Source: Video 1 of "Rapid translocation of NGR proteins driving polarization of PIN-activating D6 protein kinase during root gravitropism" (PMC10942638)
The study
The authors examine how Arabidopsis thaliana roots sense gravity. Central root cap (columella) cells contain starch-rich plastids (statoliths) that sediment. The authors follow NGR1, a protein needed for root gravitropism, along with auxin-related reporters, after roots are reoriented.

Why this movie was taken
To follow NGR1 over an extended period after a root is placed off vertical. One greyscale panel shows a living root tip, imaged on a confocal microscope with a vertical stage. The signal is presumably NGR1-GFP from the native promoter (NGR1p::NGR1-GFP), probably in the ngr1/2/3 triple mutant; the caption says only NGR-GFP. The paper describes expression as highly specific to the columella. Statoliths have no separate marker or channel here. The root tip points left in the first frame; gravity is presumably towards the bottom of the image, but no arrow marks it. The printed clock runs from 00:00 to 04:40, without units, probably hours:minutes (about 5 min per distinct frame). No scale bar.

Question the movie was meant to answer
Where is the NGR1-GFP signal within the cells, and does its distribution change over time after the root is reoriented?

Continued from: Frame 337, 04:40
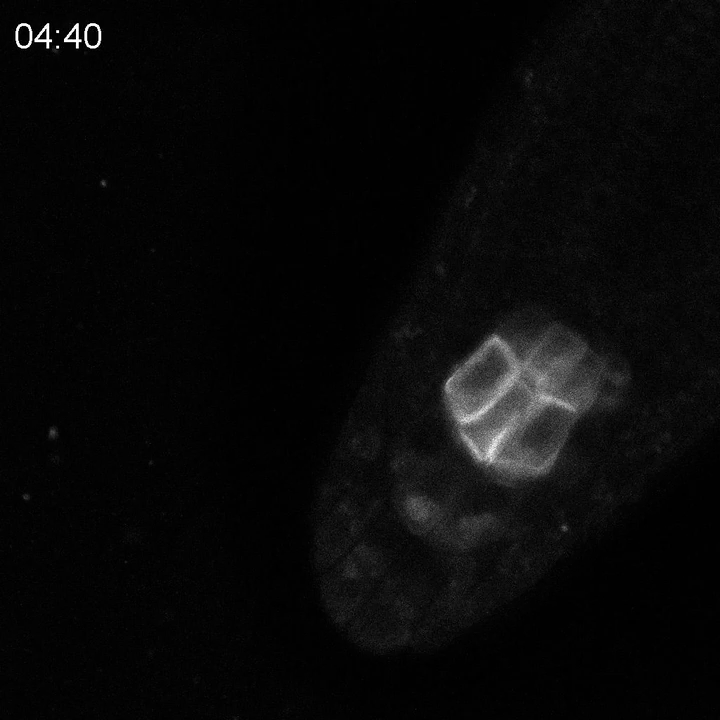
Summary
Columella cells sense gravity as statoliths settle onto their lower sides. In other work, NGR proteins link this to auxin transport, which slows lower-flank growth and bends the root. Statoliths and auxin are not visible here.

At 00:00 the root lay near horizontal, and NGR1 already lined the periphery of the uppermost bright columella cell, most strongly on its tipward face and along its lower face. Over 35 minutes the upper and tipward faces faded while the lower face held, at least partly because focus was shifting. The root turned downward slowly from the start, by 1.5–3° at 00:35 and about 5–6° at 01:05. It then turned faster, about 16° per hour around 02:00–02:45, reaching roughly 25° below horizontal at 02:45 and 50° at 04:40, slowing at the end (times assume hours:minutes). Unequal elongation behind the view probably drove this. Between about 00:40 and 01:30 the first bright cell left focus and a neighbour probably replaced it. Afterwards NGR1 stayed strongest at the middle cell's tipward-lower corner. The new upper cell began almost even and became asymmetric, its lower boundary about 1.6 times as bright as its upper membrane by 04:40.

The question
The movie answers this partly. NGR1 lies mainly at the periphery of columella cells, consistent with plasma membrane, with a weaker interior pool. It is enriched on the tipward-lower side in the first frame, before measurable bending, so polarisation did not wait for the bend. The initial relocation is not shown: imaging began with the asymmetry present. In lateral roots, the related LZY3 repolarises within 30 minutes of inversion (PMC6941992). Lower-side enrichment persists through the bend, without clear transfer to tipward faces. Focus shifts, the change of cell in view and paired neighbouring membranes limit this. Plastid association, and whether statoliths direct NGR1, cannot be judged without a statolith channel.

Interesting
1. The later upper cell grows more asymmetric during the bend. Its upper membrane and lower boundary are about equal at 01:50–02:50; the lower exceeds the upper by about a fifth at 03:20 and 60% at 04:40, mainly because the upper membrane dims after 03:50. NGR1 may keep leaving the upper side for hours. Confidence is moderate for the change and low for its cause, because the lower boundary is shared and focus may drift. Z-stacks tracking the same cells, with mosaic expression to separate apposed membranes, would test it.

2. The cells below begin with diffuse interior signal but show sharper outlines and darker interiors by 04:40. NGR1 may be moving to the membrane, or vacuoles may be enlarging during maturation. The first sharpening coincides with the focus shift around 01:00, so focus explains part of it; the lower cell's interior continues to darken afterwards. Membrane and vacuole markers, compared with unturned roots, would help.

3. Older columella cells show compact patches near their tipward or lower sides from about 00:40. These could be NGR1 on statoliths, nuclei or autofluorescence. Confidence in any one is low. Plastid and nuclear markers, plus an untagged control, would distinguish them; a second reorientation would show whether the patches sediment.

